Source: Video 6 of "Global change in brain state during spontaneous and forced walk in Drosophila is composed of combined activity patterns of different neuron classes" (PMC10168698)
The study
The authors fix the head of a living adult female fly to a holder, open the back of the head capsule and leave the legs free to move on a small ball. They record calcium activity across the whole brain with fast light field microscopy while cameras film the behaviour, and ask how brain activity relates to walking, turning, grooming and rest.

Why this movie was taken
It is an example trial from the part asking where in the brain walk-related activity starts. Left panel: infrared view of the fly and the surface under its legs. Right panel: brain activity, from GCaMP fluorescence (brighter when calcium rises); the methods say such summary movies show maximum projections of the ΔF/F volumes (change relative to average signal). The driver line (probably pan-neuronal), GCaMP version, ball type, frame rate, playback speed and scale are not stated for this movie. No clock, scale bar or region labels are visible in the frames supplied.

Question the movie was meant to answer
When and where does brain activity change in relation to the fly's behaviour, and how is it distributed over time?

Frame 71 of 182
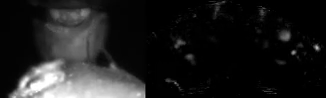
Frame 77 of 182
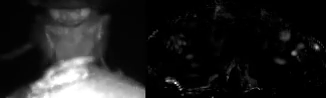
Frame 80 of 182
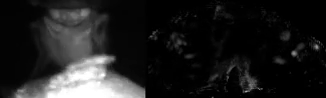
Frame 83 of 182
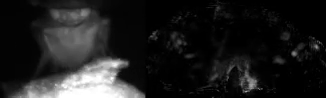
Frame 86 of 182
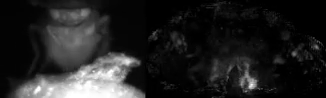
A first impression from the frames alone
The active lateral chain switches hemisphere with the leg being lifted or reached. Seen: hemisphere A (with the wedge) has its lateral sites brightest while the leg on the matching side of the behaviour panel is swept and held raised (114-132). Hemisphere B then activates roughly mirror-image sites around a reach by the other leg (168-182). Around first movement (68-78), B also shows a far lateral spot, a lower crescent and neighbouring spots as the leg on B's panel side changes posture. In B, the folded-leg posture (about 155-166) brings only weak activity, while the reach brings a flare, so active movement may matter more than holding. Inference: leg- and side-specific command, touch or proprioceptive signals, or one-sided action selection. The notes say 'one-sided' but do not match the sides. Caveats: panel mirroring is unknown, so this could be ipsilateral or contralateral; there are few events; A's sites also fluctuate at rest (47-73); and the wedge begins by 104, before the conspicuous lift.

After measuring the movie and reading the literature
One-sided brain flares only loosely follow legs
In this one fly, matching spots on the two sides of the brain light up one side at a time, but only 2 of 5 rises fall on the side of the busier leg and two happen while the fly stands still, so a leg-specific signal is possible but not shown.

The strict claim, that the active hemisphere switches with the leg being lifted or reached, did not survive counting. Of five rises in the paired sites, two match the busier leg's side over the rise, two occur while the fly stands still, and one while both sides move equally. Around onset none of the five is clearly one-sided to the matching leg. Of four sustained one-sided leg episodes, two are accompanied by a rise on the matching side. All this is one fly and one trial, with left and right known only as picture sides.

What is seen is the pairing. Reflecting hemisphere A's two sites across the midline lands within 2 pixels of B's. One side is bright while the other is near background: at frame 125 A reads 139 and 74 against 5 and 1; at frame 182 B reads 88 and 124 against 11 and 12. Repeated frames or drift would not make this.

Two events favour a leg link. B begins to rise at 168-169 with small right-side motion, and a right-side limb is extended at 171-172. A takes a second step at 117-123 as the left foreleg is lifted and held. Against it, most of A's rise, 26 to 102, falls in frames 101-111, before the left lift at 113-115. A flares from 9 to 89 at frames 40-56 with no leg motion, and starts the movie at 110. Left movement at 139-143 and right movement at 146-158 bring no matching rise. The high correlation rests on about two slow events.

Other movies do not help: none of four tests it. Video 1 activates both sides in walking. A Video 7 spot jumps after small leg adjustments, but which leg moved is hidden and the spot is not matched to this pair.

The paper uses this movie for ventral-to-dorsal spread. The figures opened split hemispheres only for turning. The nearest paper I opened, PMC10076225, sends leg and behavioural-state signals to AVLP but finds individual leg movements do not explain them. The source paper also cites a leg map in AVLP and WED that I could not open.

Cause and mechanism are untested. Ongoing one-sided activity with two chance matches is the likeliest reading (about 50%); some leg, touch or visual input is possible (about 35%); a strict side-specific leg code is unlikely (about 8%). It would need per-leg tracking across many lifts and flies, known orientation, and single-leg stimulation.

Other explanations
1. Ongoing one-sided activity unrelated to the legs, with two chance matches: about 50%. For: 2 of 5 rises while still; decay from frame 1; the paper says some components have walk R2 indistinguishable from zero. Against: the tight timing of the B flare.
2. Visual or antennal reafference from a raised leg beside the head: about 15%, counted inside the 35%. For: the left leg is beside the head at 115-132. Against: contact not visible; A's first and larger step precedes the lift.
3. Turn signal: about 10%. Against: ball nearly still at 168-182; AVLP components show no significant one-sidedness in turning.
4. Motion, reconstruction or display artefact: about 5%. Against: mirrored compact spots and smooth decays.

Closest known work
Nearest opened: PMC10076225 (selected passages). Same: leg and behavioural-state signals ascend mainly to AVLP and GNG; turn neurons are side-specific and reach WED; foreleg neurons reach AVLP. Differs: individual leg movements did not explain ascending-neuron activity, which argues against a single-leg code. Left as new: only that a mirror pair of lateral sites can be active one side at a time in this fly; the leg link is unproven.
PMC12048489 (opened, selected passages): club leg chordotonal and 8B/10B ascending neurons reach AVLP, WED, SAD, GNG; integrated across legs; connectome, not behaviour.
PMC6395010 (opened, selected passages): light-field study; antisymmetric left/right activity in turning; asynchronous left/right voltage switching in nodulus and bridge; not legs.
PMC10495430 (abstract only): residual brain-wide activity not tied to behaviour; the ordinary rival.
Tsubouchi 2017: known only as cited in the source paper, not opened; its AVLP/WED leg map may already cover a leg signal.

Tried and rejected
The correlation as proof: about two slow events, 18 related variants, weak with rate of change. Event count: against a strict rule. Video 1 as a test: both sides rise together (L 24, R 25 at frame 155; 127, 133 at 200). B's early spot (148,52) as the late B cluster: about 5 px off and active at rest, so not counted. Anatomical names and true left/right: not recoverable.

